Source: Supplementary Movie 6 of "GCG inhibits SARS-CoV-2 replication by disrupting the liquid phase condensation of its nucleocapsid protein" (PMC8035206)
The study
The authors examine how N protein behaves when it meets RNA, both as purified protein and inside cultured human cells, and test N variants and candidate chemicals.

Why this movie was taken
It is a FRAP (fluorescence recovery after photobleaching) test in living H1299 human lung cancer cells. The cells carry N protein fused to the green fluorescent protein mEGFP, switched on with doxycycline (100 ng/ml, 12 h), and were then transfected with poly(I:C), a synthetic double-stranded RNA analogue (1 µg/ml, 6 h). Green is N-mEGFP. The view is a single close-up panel of N-mEGFP signal inside a cell. A selected region is bleached with a 488-nm laser pulse; the region and the moment of bleaching are not marked in the frames shown. Images were collected about every 0.5 s; the printed red clock runs from 0 to 26.6 s. No scale bar is visible in the frames shown.

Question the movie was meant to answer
After part of the N-mEGFP signal is bleached, does the fluorescence there change over time, and if so how fast and how completely?

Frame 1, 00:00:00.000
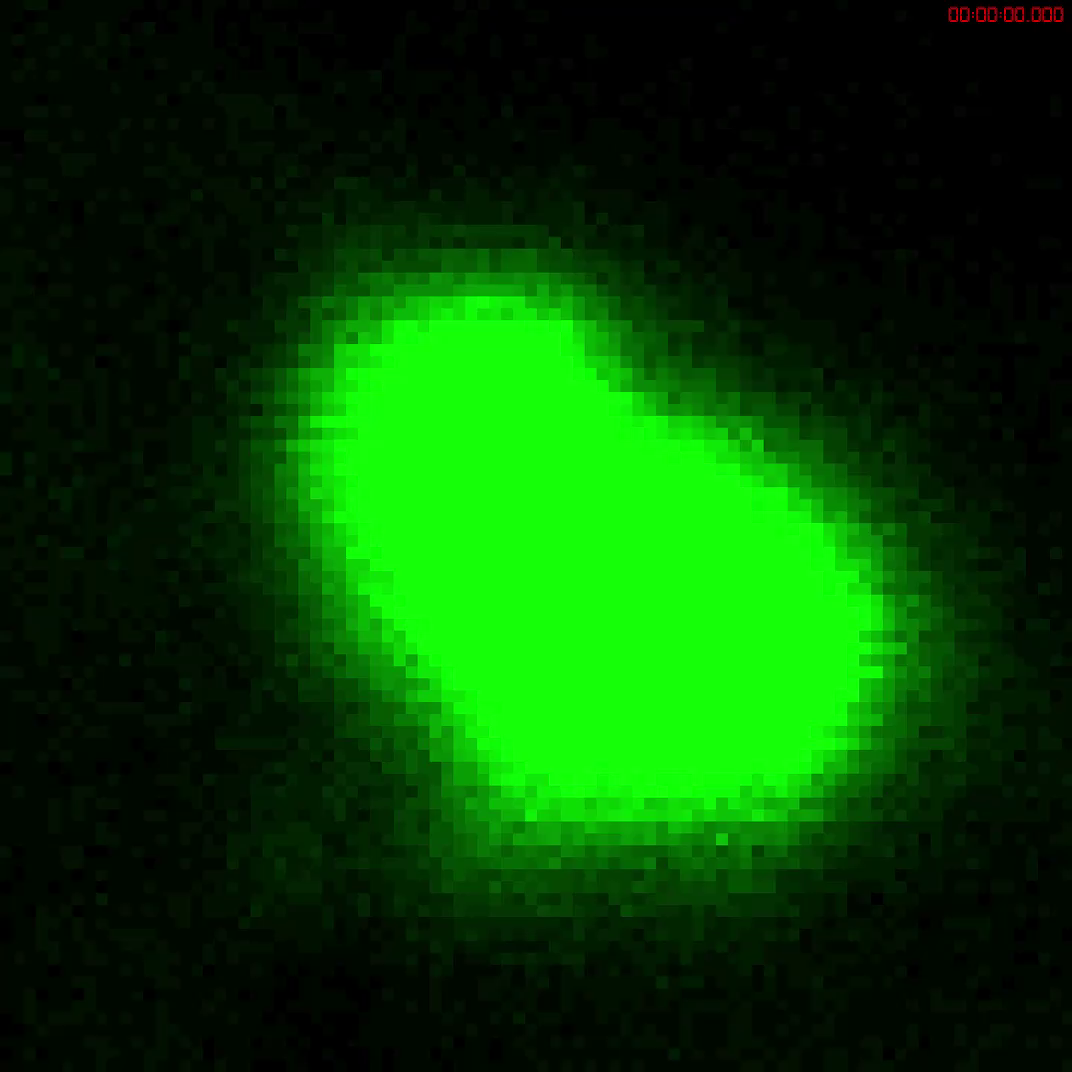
N-mEGFP in this lung cancer cell has gathered into one dense, compact body, while the surrounding cell holds only a faint trace of it. The SARS-CoV-2 N protein packages the viral genome. From other work, it has two folded domains, one that mainly binds RNA and one that dimerises and also binds RNA, joined and flanked by flexible disordered segments. Each dimer can therefore grip RNA at several points and crosslink strands into a condensate. Here the transfected poly(I:C) probably supplies that scaffold, although host RNA and stress-granule proteins could also contribute; only N is labelled.

The bleach will test whether N molecules are free to move. If they unbind and diffuse, bright N from elsewhere in the body or from the dilute pool should refill the dark region; if they are locked in a stable network, it should stay dark.

No bleached gap is visible yet, so this appears to be the pre-bleach state. The body is elongated with a shallow notch between two lobes, which might be two condensates that merged without fully rounding, but one frame cannot show that. The signal is saturated across the interior, so any internal differences in N concentration are hidden.

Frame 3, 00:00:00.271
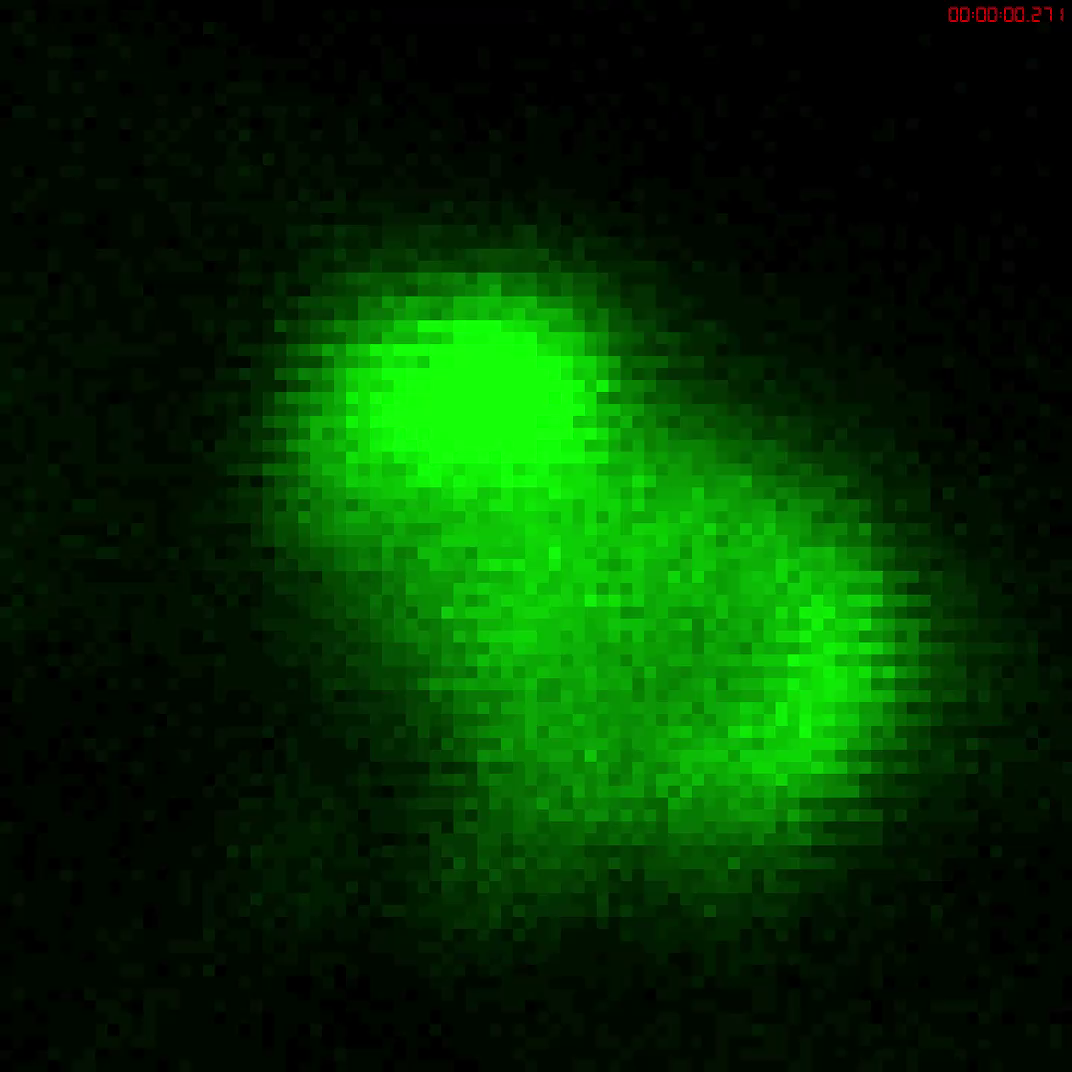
The bleach has now destroyed the fluorescence of many mEGFP tags. N itself is probably still there, because the condensate's broad outline persists and a loss within 0.3 s is too quick for disassembly or degradation. The dimming shows first in the larger lobe, whose far rim stays brighter, and then in the bridge between the lobes, leaving a bright core in the smaller lobe. The bridge began above the display limit, so its first loss was hidden; between 0.14 and 0.27 s the bridge and the larger lobe's interior fade by similar fractions, about a fifth to a quarter. One broad region is therefore probably being bleached at once, rather than bleached N spreading from the lobe into the bridge.

The loss continues between these frames, so the laser was probably still delivering light. The smaller lobe's bright core also shrinks, so the reservoir of fluorescent N has been reduced and full recovery may be impossible even if every molecule is mobile.

No refilling is visible yet. Because the starting signal was saturated, the fraction bleached cannot be judged by eye.

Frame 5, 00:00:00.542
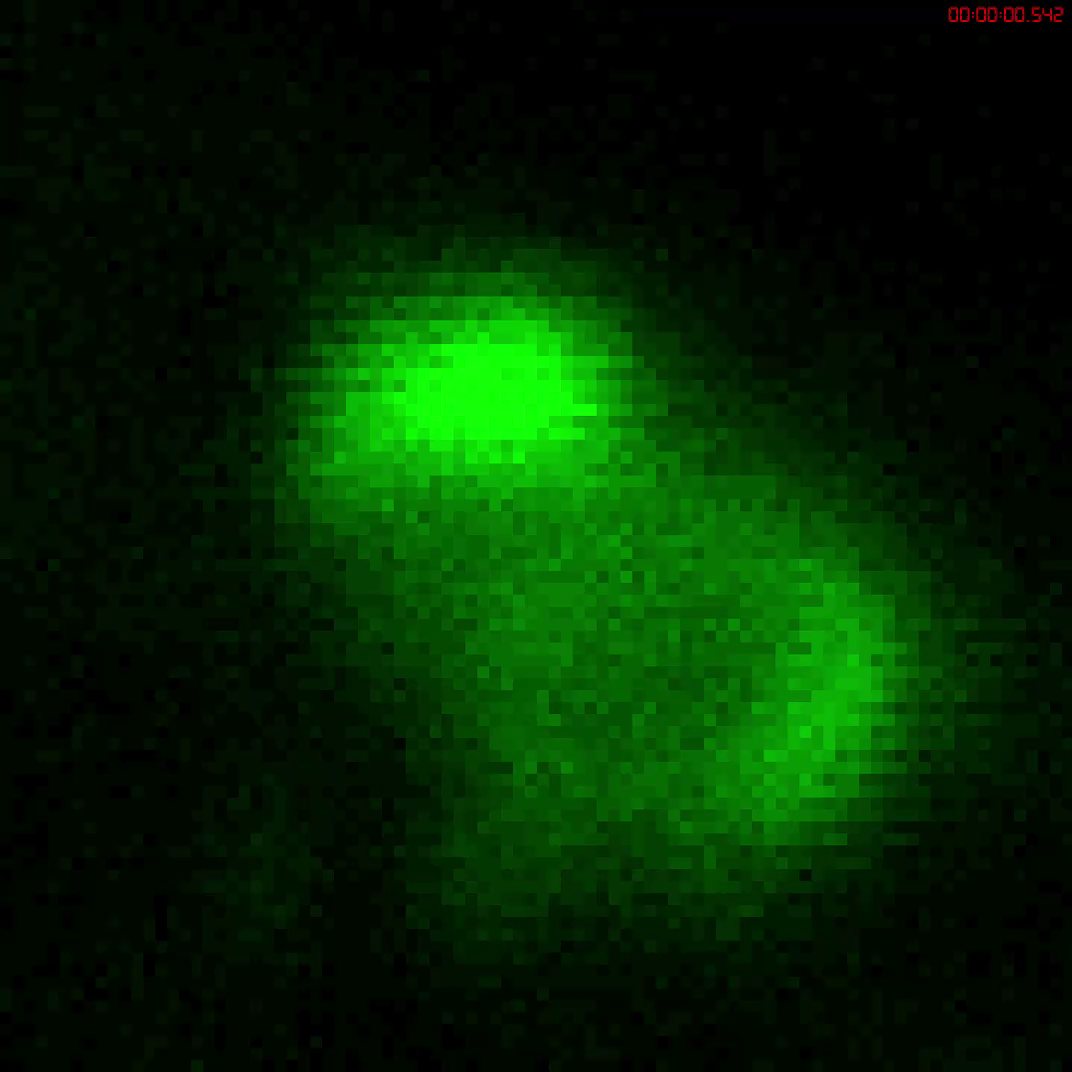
N-mEGFP in the condensate is still losing fluorescence faster than it can be replaced, so the bleach was not finished at the last note. The larger lobe and the bridge dim steadily through this interval, as does the lobe's far rim, and the smaller lobe's bright core shrinks. A continuing loss over the whole body, with no rise anywhere, fits ongoing laser exposure better than N moving from one lobe to the other. Bleached and bright molecules swapping places could add to the dimming of the rim and core, but the frames cannot separate that from stray light.

The smaller lobe and the far rim stay clearly brighter than the middle of the larger lobe, so N has not mixed evenly across the body within about half a second. That rules out near-instant mixing, but slower exchange remains possible, and recovery can be judged only once the signal stops falling. The condensate keeps its outline, with no sign that it is dissolving.

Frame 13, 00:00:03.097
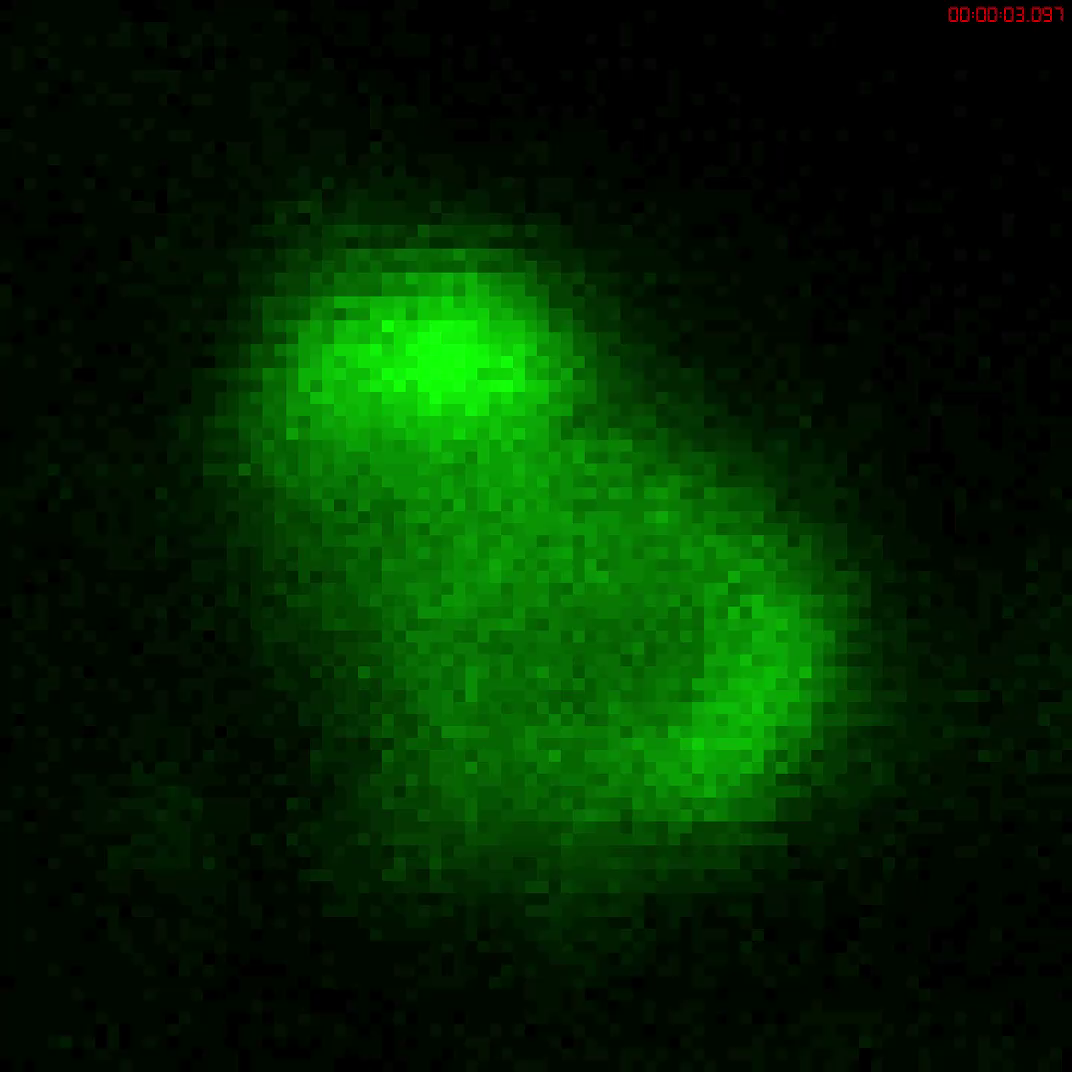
N-mEGFP appears to be moving into the bleached region: the loss ends about 1 s in, then signal starts to return. Until then the whole body keeps dimming, including the smaller lobe, so no part was left fully unbleached. By 1.6 s the bridge and larger lobe are brightening, and by 3.1 s they exceed their level at 0.54 s. The bridge beside the smaller lobe gains most, while a darker patch persists in the larger lobe next to its bright rim. This pattern fits N diffusing in from brighter neighbouring regions, probably by repeatedly releasing and rebinding RNA, so at least part of N is probably not locked in place.

The smaller lobe also brightens after 1 s, although it lost signal itself, so internal mixing cannot be the whole story. N may enter from the cytoplasm or from above and below the focal plane. Some of the earliest rise could be mEGFP leaving a reversible dark state, especially because imaging slows from every 0.14 s to every 0.5 s at this moment, a change known to produce a false upward jump in GFP FRAP (PMC4169462). The condensate drifts as a unit and keeps its two-lobed outline. Recovery is partial so far.

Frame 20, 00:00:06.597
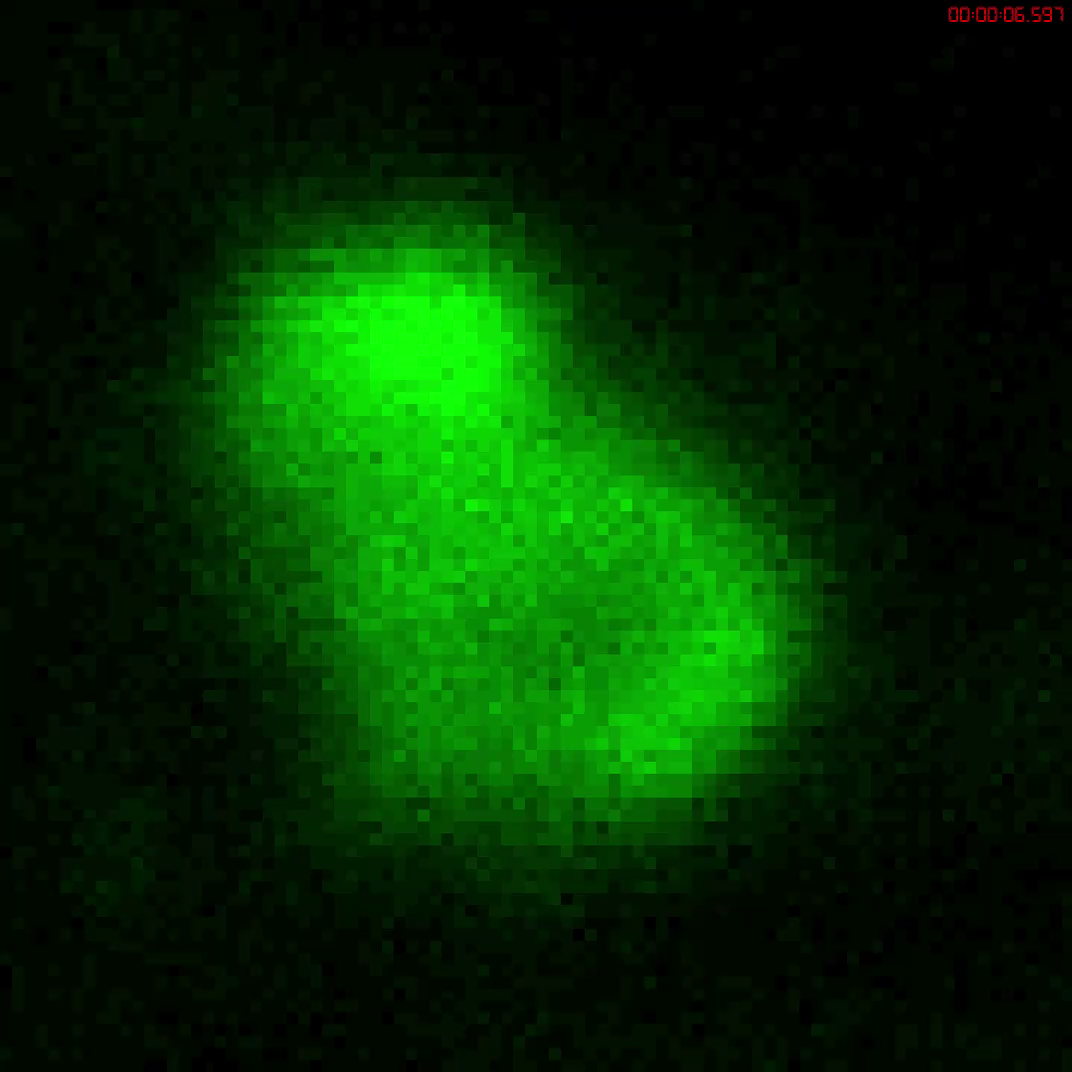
N-mEGFP keeps refilling the bleached part of the condensate, so more of it is proving exchangeable. The bridge is now continuous with the smaller lobe in a smooth gradient, and the dark patch in the larger lobe has become shallower, its edge with the bright rim blurring. The bridge gains by about two fifths in this interval and the larger lobe's interior by about a third, so filling is only slightly ahead near the smaller lobe. That fits N diffusing through the RNA-rich interior, slowed by repeated binding, but also N reaching the whole bleached region from outside the plane.

The smaller lobe should dim if it were simply donating N, yet its bright core enlarges and its outer flank brightens. Some signal must therefore come from elsewhere: N from the cytoplasm or from condensate above and below the focal plane, or mEGFP returning from a dark state. The interior gains at only about half the rate of the first two seconds of recovery. Such slowing is expected of exchange as bright and bleached N approach balance. Recovery remains incomplete, with the interior of the larger lobe still dimmest.

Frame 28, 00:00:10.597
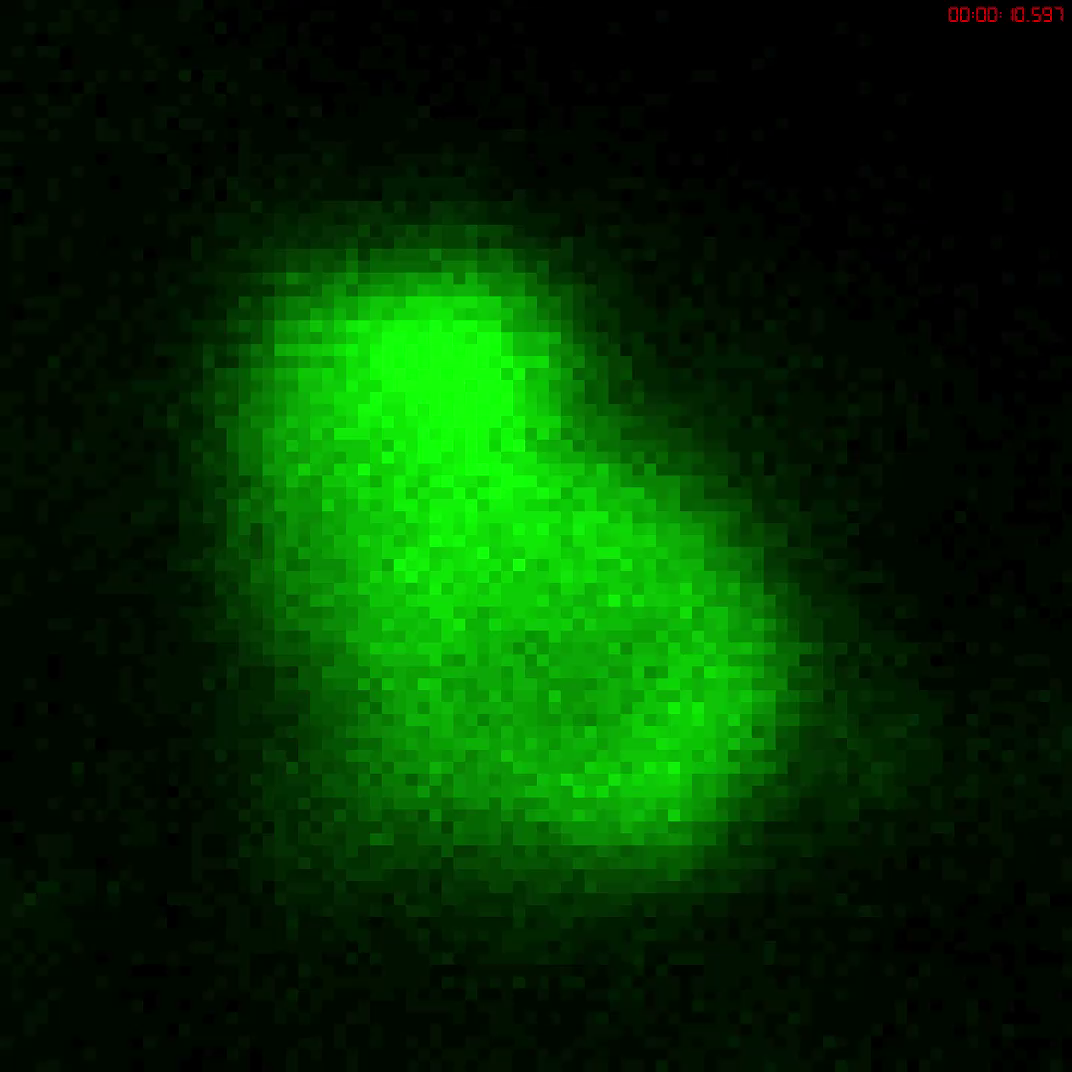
N keeps exchanging inside the condensate, and the bleached gap is now mostly a shallow dip in the larger lobe. The far rim stands out less because the interior beside it gains by about a sixth while the rim shows little net change. N moving the short distance inward from the rim, by repeatedly releasing and rebinding RNA, would do this. The bridge and the near half of the larger lobe brighten by about the same proportion as the deep interior, so the interior is not catching up with the bridge. Near-equal gains over this whole region suggest that N also arrives from outside the imaged plane, rather than only by diffusing from the smaller lobe.

The condensate as a whole gains signal about half as fast as in the previous interval, as expected when exchange approaches balance. The far rim fades slightly until about 8.6 s, brightens by 10.1 s and dims again by 10.6 s as the body drifts; focus probably causes such swings, but they do not explain the steadier rise of the interior.

The notch persists, so N can move without the condensate rounding up within seconds.

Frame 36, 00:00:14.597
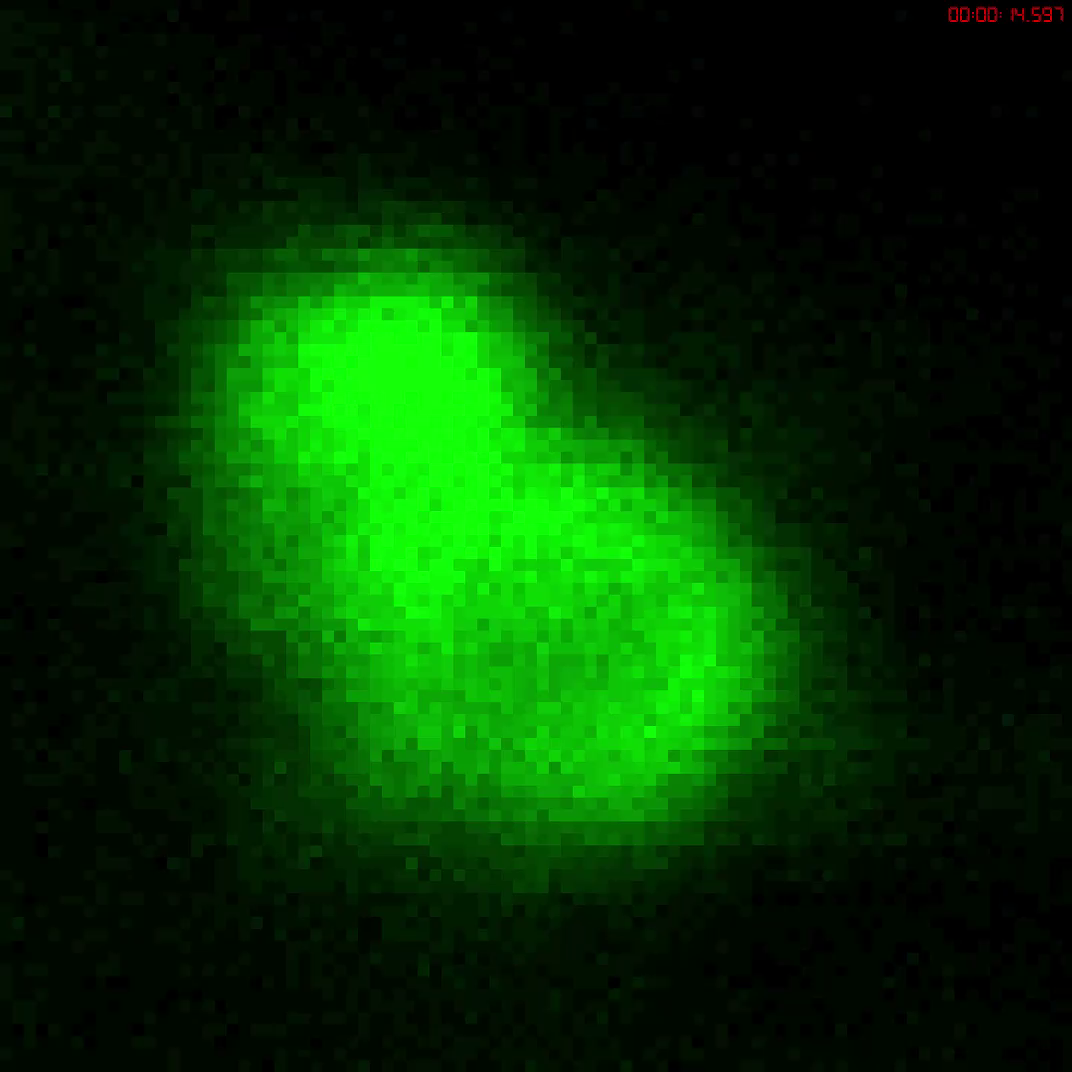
N-mEGFP still gains signal throughout the condensate, more slowly than before. The smaller lobe's brightest core enlarges and joins a near-saturated bridge that reaches the near half of the larger lobe. The larger lobe's deep interior, flank and far rim all brighten by about a tenth, so the interior remains dimmer than both rim and bridge and internal contrast has barely fallen.

If N were only redistributing inside the imaged plane, the brighter regions should lose signal as the dim patch gains it. A rise everywhere instead points to fluorescent N arriving from outside the plane, either from the cytoplasm or from condensate above and below. The rise is gradual and the condensate's margins keep about the same sharpness, so a focus change is probably not the main cause, although the body still wanders back and forth. The dim interior could mean slow diffusion through RNA-bound N, a fraction that hardly exchanges, or a region that held less signal from the start, which saturation would have hidden.

The notch is as distinct as before, so the lobes show no sign of rounding into one drop.

